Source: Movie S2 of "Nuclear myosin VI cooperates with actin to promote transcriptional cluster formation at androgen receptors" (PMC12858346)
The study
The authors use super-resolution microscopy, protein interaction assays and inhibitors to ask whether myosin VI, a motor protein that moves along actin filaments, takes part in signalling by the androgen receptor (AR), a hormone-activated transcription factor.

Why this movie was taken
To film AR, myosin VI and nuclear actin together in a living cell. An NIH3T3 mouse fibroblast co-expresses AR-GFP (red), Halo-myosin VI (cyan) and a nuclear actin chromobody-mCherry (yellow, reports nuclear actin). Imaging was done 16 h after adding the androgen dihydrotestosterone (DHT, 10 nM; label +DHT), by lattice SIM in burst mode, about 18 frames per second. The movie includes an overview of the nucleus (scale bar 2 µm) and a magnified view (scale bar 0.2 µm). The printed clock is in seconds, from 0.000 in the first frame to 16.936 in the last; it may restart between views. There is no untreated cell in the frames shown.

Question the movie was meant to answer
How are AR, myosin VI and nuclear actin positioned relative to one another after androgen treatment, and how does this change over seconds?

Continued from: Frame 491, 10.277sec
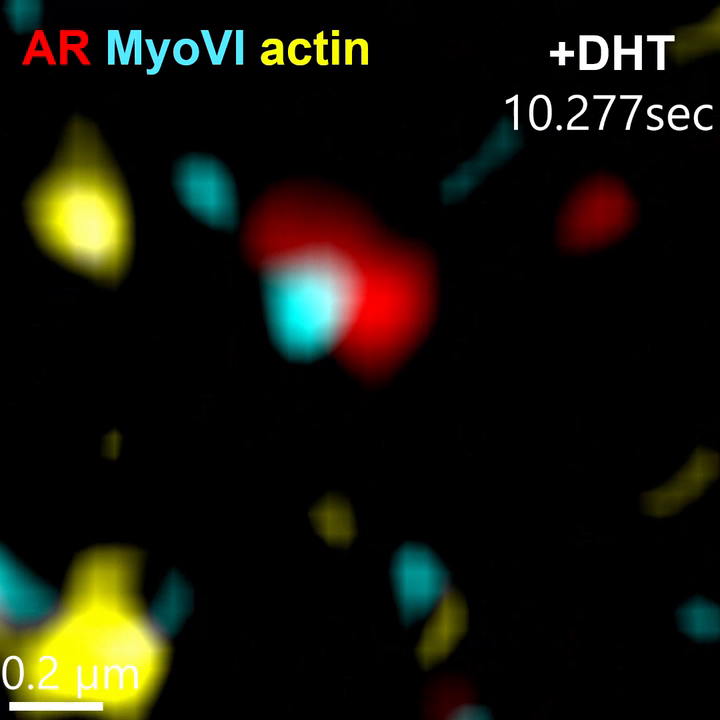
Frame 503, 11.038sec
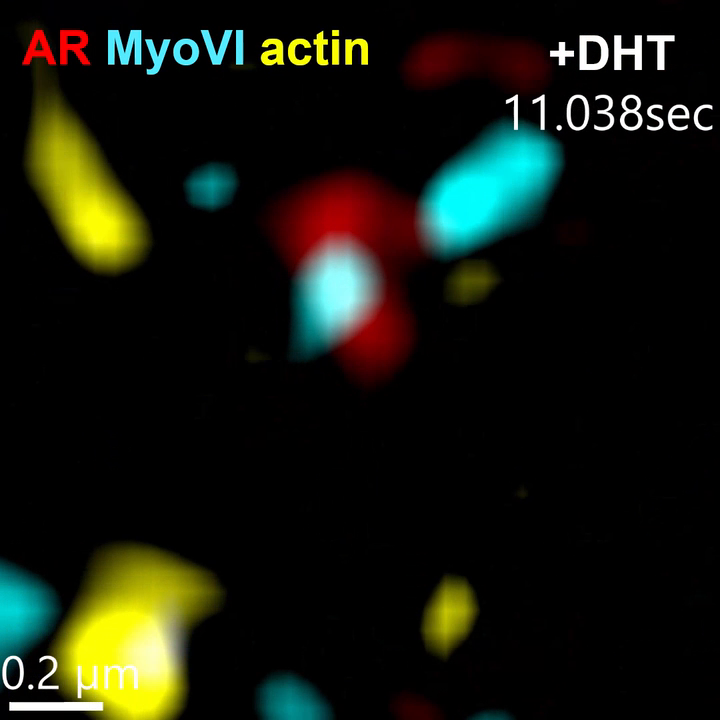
Myosin VI builds up again beside the central AR site and makes a second contact with it. A faint strand, lying along part of the earlier span, thickens by 10.5 s and meets an arm of AR at 10.7 s, then brightens and lengthens to about 0.45 µm by 11.0 s. Return to the same place suggests a favoured binding site, perhaps shared chromatin. An actin speck appears nearby from 10.8 s but does not bridge the contact.

Inside the AR site, the original motor patch shifts about 0.1 µm inward to overlap AR almost fully between 10.7 and 10.8 s, just as AR's brightest lobe dims. AR release or rearrangement could explain this, as could rotation of the cluster; since the whole nucleus changed pattern in that one step, the coincidence is weak evidence that motor arrival displaces AR. The upper-right AR nearly disappears by 10.7 s without motor contact.

Motor leaves the core of the upper-left actin after 10.5 s, and the actin then stretches into a bar over 0.4 µm long, probably through filament growth or realignment that does not need overlapping motor.

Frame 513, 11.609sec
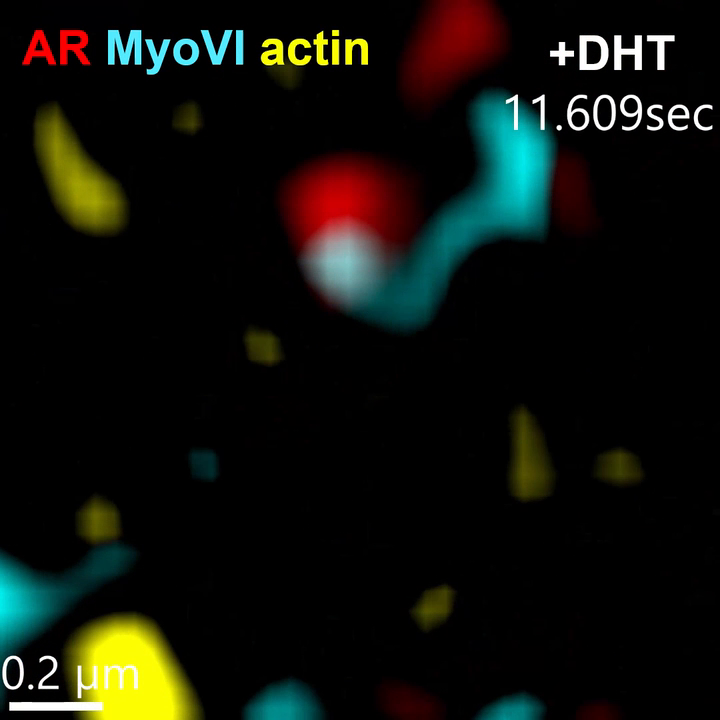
Myosin VI links its two contacts with the central AR site, rebuilding a long span that this time runs into the motor patch overlapping AR. A fainter bridge fills the roughly 0.1 µm gap by 11.2 s, and by 11.4 s the motor forms a bent strand about 0.7 µm long. Motors binding along shared chromatin or undetected filaments would explain this better than stepping, though a structure tilting into focus remains possible. The actin speck beside the new bridge is gone by 11.4 s, so the span outlasts it.

AR meanwhile loses its side arm and lower lobe, then brightens into one compact body by 11.6 s as the overlapping motor dims. AR could be consolidating at the site, or its cluster could be rotating. A faint AR trace also returns against the strand's far end, again placing AR at both ends.

The upper-left actin bar shrinks to about 0.3 µm. The lower-left actin loses its extension and motor overlap by 11.4 s, then sheds a thin neck, leaving a separate speck and further evidence of local remodelling.

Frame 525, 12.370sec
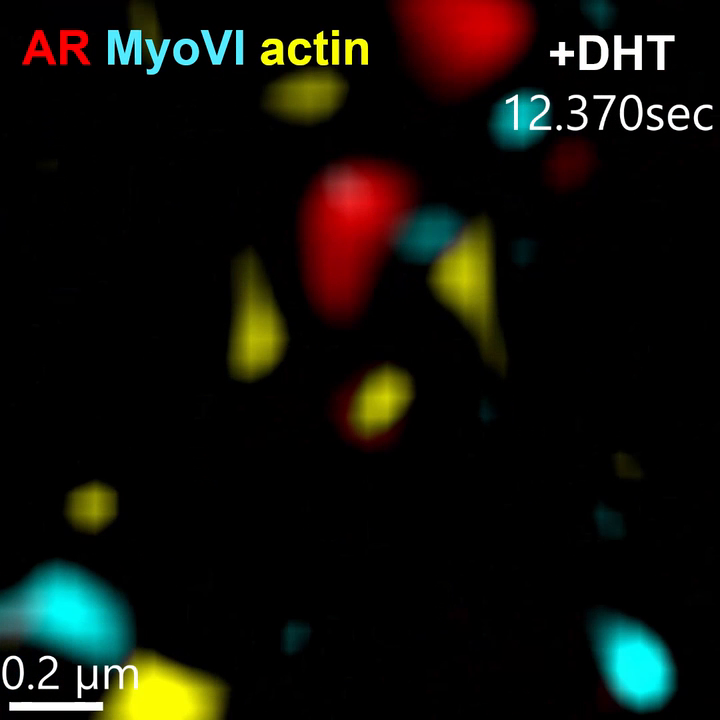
Myosin VI's second long span collapses, and actin gathers where it broke. The strand is a thread by 11.8 s and has split by 12.2 s into an upper patch and one beside the central AR. Motor overlap at AR's lower end fades between 11.8 and 12.0 s, yet AR persists, lengthening to about 0.35 µm. A faint motor trace overlaps AR's opposite end by 12.4 s. This fits motor dissociation and rebinding, though tilting remains possible.

An actin dot appears beneath the thinning strand at 11.8 s, touches motor by 12.0 s, then grows a tail. By 12.4 s motor lies between AR and this actin wedge. Unlike the first AR–actin–motor row, this order would suit a motor holding AR while gripping actin, but the patches are too large to show molecular linkage.

Below, actin overlaps a small AR focus without motor, strengthening by 12.4 s, so AR–actin proximity does not require visible myosin VI. The upper-left actin bar has essentially vanished by 12.0 s while these other bodies grow, again indicating local turnover.

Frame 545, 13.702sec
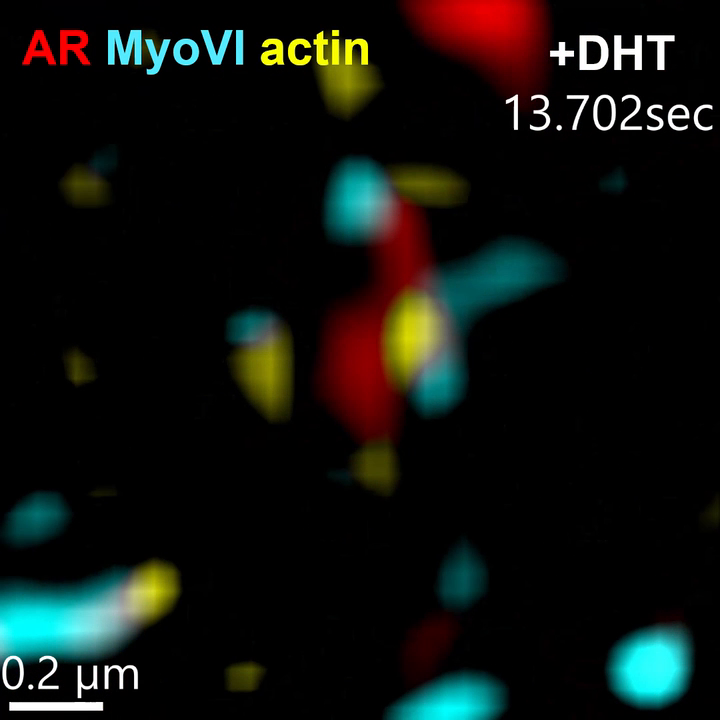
AR joins two neighbouring foci into one elongated body, and actin and myosin VI then gather along its side. The central AR reaches down at 12.8 s and by 12.9 s merges with the small actin-overlapped focus, making a body about 0.6 µm long. Myosin VI now overlaps much of AR's upper half, where AR dims while the lower part persists, and by 13.7 s this motor has condensed into a patch at AR's upper end. Receptors may be redistributing between adjoining chromatin sites, although tilting could look similar.

The motor-to-actin arrangement at 12.4 s does not last: by 12.8 s the actin wedge has thinned away from the motor, which stays on AR, weakening the idea of a stable grip. Actin then gathers against AR by 12.9 s, in the same step as the AR merger and the loss of the large lower-left actin body; because the whole nucleus changed pattern then, a shift in focus or imaging may have sharpened these events. Myosin VI, only specks at this actin's ends at 13.1 s, lines its outer side by 13.5 s. Actin now lies between AR and motor even as it shortens to about 0.2 µm, suggesting motor recruitment to filaments but not proving linkage.

At the lower left, elongating motor meets a smaller actin body.

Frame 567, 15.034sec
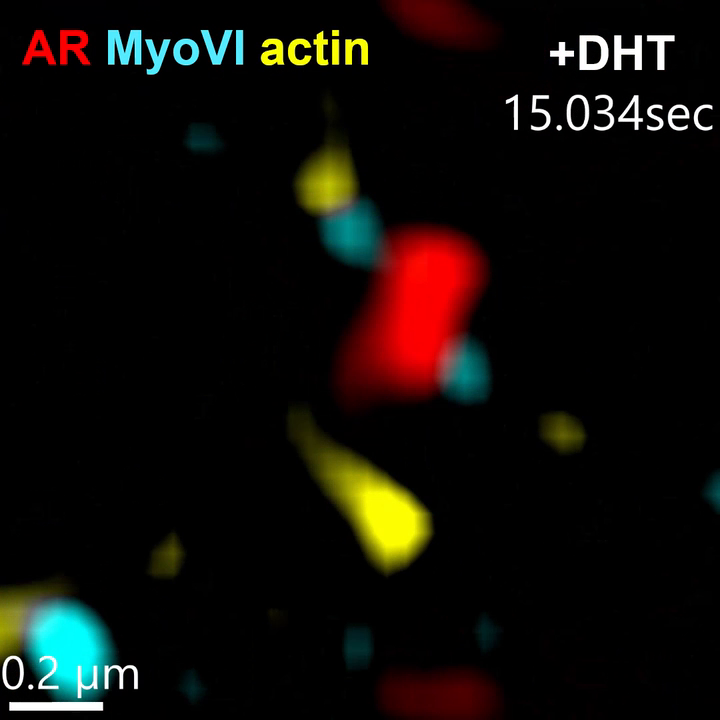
Myosin VI briefly links AR to an actin body, and AR builds up as that link fails. Actin between AR and motor first sends a thin neck to the dot below at 13.9 s. By 14.1 s motor forms a strand about 0.7 µm long, starting on AR's flank and running past that lower actin, which it partly overlaps. It appears from one image to the next, within 0.2 s, so recruitment along the new actin or shared chromatin explains it better than stepping; tilt into focus remains possible.

By 14.7 s the strand has shortened to span AR's lower corner and the actin body, an arrangement that would suit tethering, yet by 15.0 s only a small motor patch is left at AR's corner. Meanwhile AR brightens and compacts to about 0.4 µm as most of its motor overlap and its side actin disappear, so retaining AR needs neither the strand nor that actin. The lower actin also brightens and extends a tail up toward the level of AR's lower end, stopping about 0.15 µm short.

At AR's other end, an actin bar abuts AR directly at 14.7 s; by 15.0 s a motor patch lies between them, so the contact order again changes.

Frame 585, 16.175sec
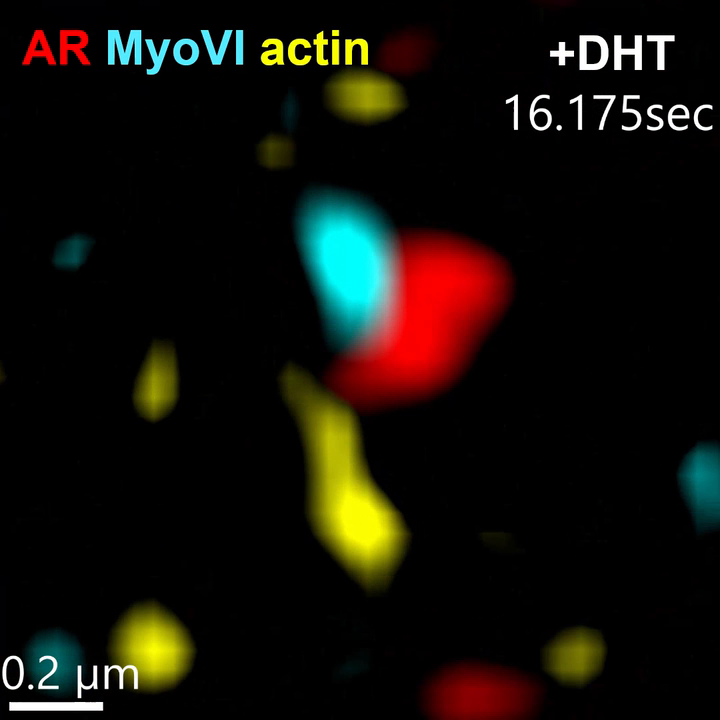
Myosin VI accumulates on AR from a patch that began between actin and receptor, making this the longest-lived three-part row at the central site. The motor overlaps AR's upper edge by 15.4 s, brightens sharply by 15.8 s and spreads down AR's flank to about 0.35 µm by 16.2 s. Actin at its far end shrinks, regrows by 15.6 s, then withdraws by 16.2 s, so the row lasts about 1 s and the motor again stays with AR rather than actin. Recruitment to AR-associated chromatin or coactivators would fit, perhaps aided at first by actin, although tilt into focus could add apparent growth. AR remains bright and about 0.4 µm across, so motor gain here comes without AR loss.

At AR's lower end, receptor and actin extend toward each other: the actin tail touches AR by 15.6 s and thickens by 16.2 s into a body about 0.5 µm long. No motor lies at this contact, suggesting that AR–actin proximity and AR–motor overlap can arise independently.

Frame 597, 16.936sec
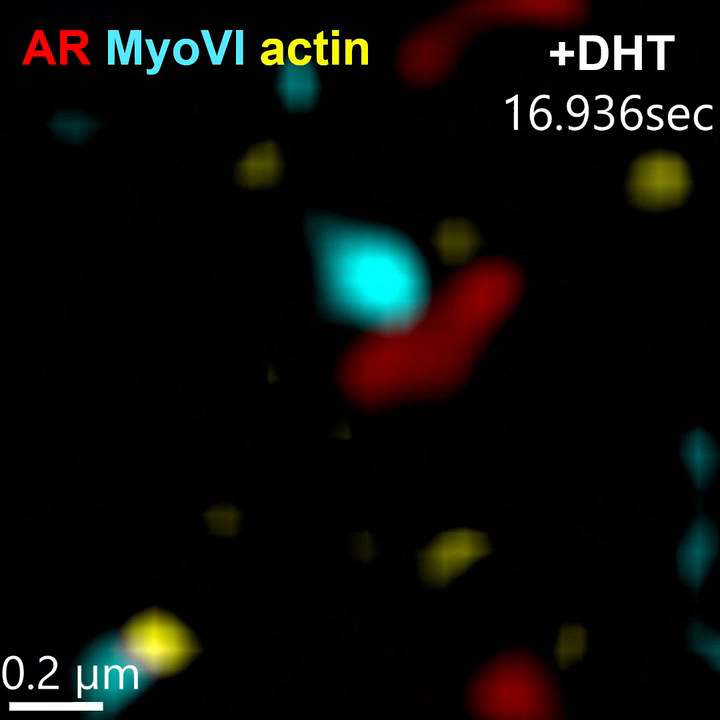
Myosin VI stays at the central AR site while receptor and actin are lost there. The actin body touching AR's lower end dims and thins at its middle by 16.4 s, lets go of AR and shortens to about 0.4 µm by 16.6 s, and is almost gone by 16.7 s, leaving specks. Losing the rest within 0.2 s is too fast for ordinary end depolymerization, so severing, unbundling or movement out of focus is more likely. AR starts to narrow and lose signal earlier, by 16.4 s, then dims further as the actin goes, ending as a bar about 0.2 µm wide, probably through receptor release or tilting. Bleaching is unlikely to be the main cause, since AR brightens into an arc above.

The motor dims, then recovers as a compact patch, with its AR overlap reduced to a sliver. Contact has now lasted about 1.5 s, outliving both actin neighbours. At the lower left, motor newly overlaps a persistent actin dot.

The movie therefore ends with recurring, changeable AR–motor–actin contacts rather than one stable three-part complex; whether DHT causes them needs an untreated cell.

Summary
DHT-bound AR gathers in nuclear foci of about 0.2 µm, while myosin VI and actin form separate small assemblies. In the overview (0–17 s), AR–motor contacts range from brief to lasting: the AR focus at the lower pole keeps motor against it throughout, the upper-left rim focus holds it for most of 2–13.7 s and regains it after 15 s, and others are touched for only a second or two. A central actin body repeatedly shrinks and re-extends without dissolving, with motor overlapping it on and off. The magnified view replays the same 17 s. An AR–actin–motor row at 0 s breaks up by 0.4 s. At the central site an AR crescent (1.7–3.4 s) gives way to myosin VI, and AR gathers there again from 5.1 s. Motor strands span toward neighbouring AR at 8.0–8.9 s and 11.2–11.8 s. AR joins a neighbouring focus at 12.9 s, with actin and motor alongside. From 15.4 s motor contact with AR lasts about 1.5 s, outliving adjacent actin. Probably AR is held by chromatin or coactivators while motors exchange around it. Timing finer than about 0.6 s is uncertain: images are 0.19 s apart, and about every third one motor and actin patterns jump across the whole nucleus together, as overlapping burst reconstruction or focus would produce; sliding SIM does not speed up super-resolved detail (PMC7901338).

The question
Partly answered. After DHT, AR and myosin VI share sites more than chance predicts: about 27% of AR foci have motor within 0.09 µm, against 11% when the motor pattern is shifted 0.4–0.6 µm. AR–actin proximity is no higher than chance (6% against 5%), and actin–motor proximity is modestly raised (15% against 10%). Most AR–motor overlap therefore occurs without visible actin beside it. At the central site three-part rows last about 1 s or less, and their order changes. The movie cannot show direct binding, force or stepping, and shared preference for the same chromatin could give the same enrichment. Without an untreated cell, it cannot show that DHT causes these contacts.

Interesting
1. Myosin VI twice forms strands of about 0.6–0.8 µm between the same two AR sites, partly along the same path. They could mark shared chromatin or undetected filaments linking the sites. Confidence is moderate for recurrence, low for linkage, because the first appeared during a nucleus-wide jump in motor pattern. Test with DNA-locus labels, volumetric imaging and motor mutants unable to bind actin or cargo.

2. AR–motor contact at the lower pole is unbroken for 17 s, while most others are brief. A stable subset of AR sites may retain or constantly replenish myosin VI, perhaps active loci or sites near the nuclear envelope. Confidence is high for the contact, low for its meaning. Test by single-molecule motor tracking at AR foci together with a nascent-RNA reporter.

3. AR brightens and compacts as most motor overlap and side actin disappear (14.7–15.0 s), yet stays bright as motor accumulates (15.8–16.2 s). AR retention may therefore not need continuous motor contact. Confidence is low to moderate, from one site. Test by single-molecule AR tracking with acute myosin VI inhibition, measuring dwell times and transcription.

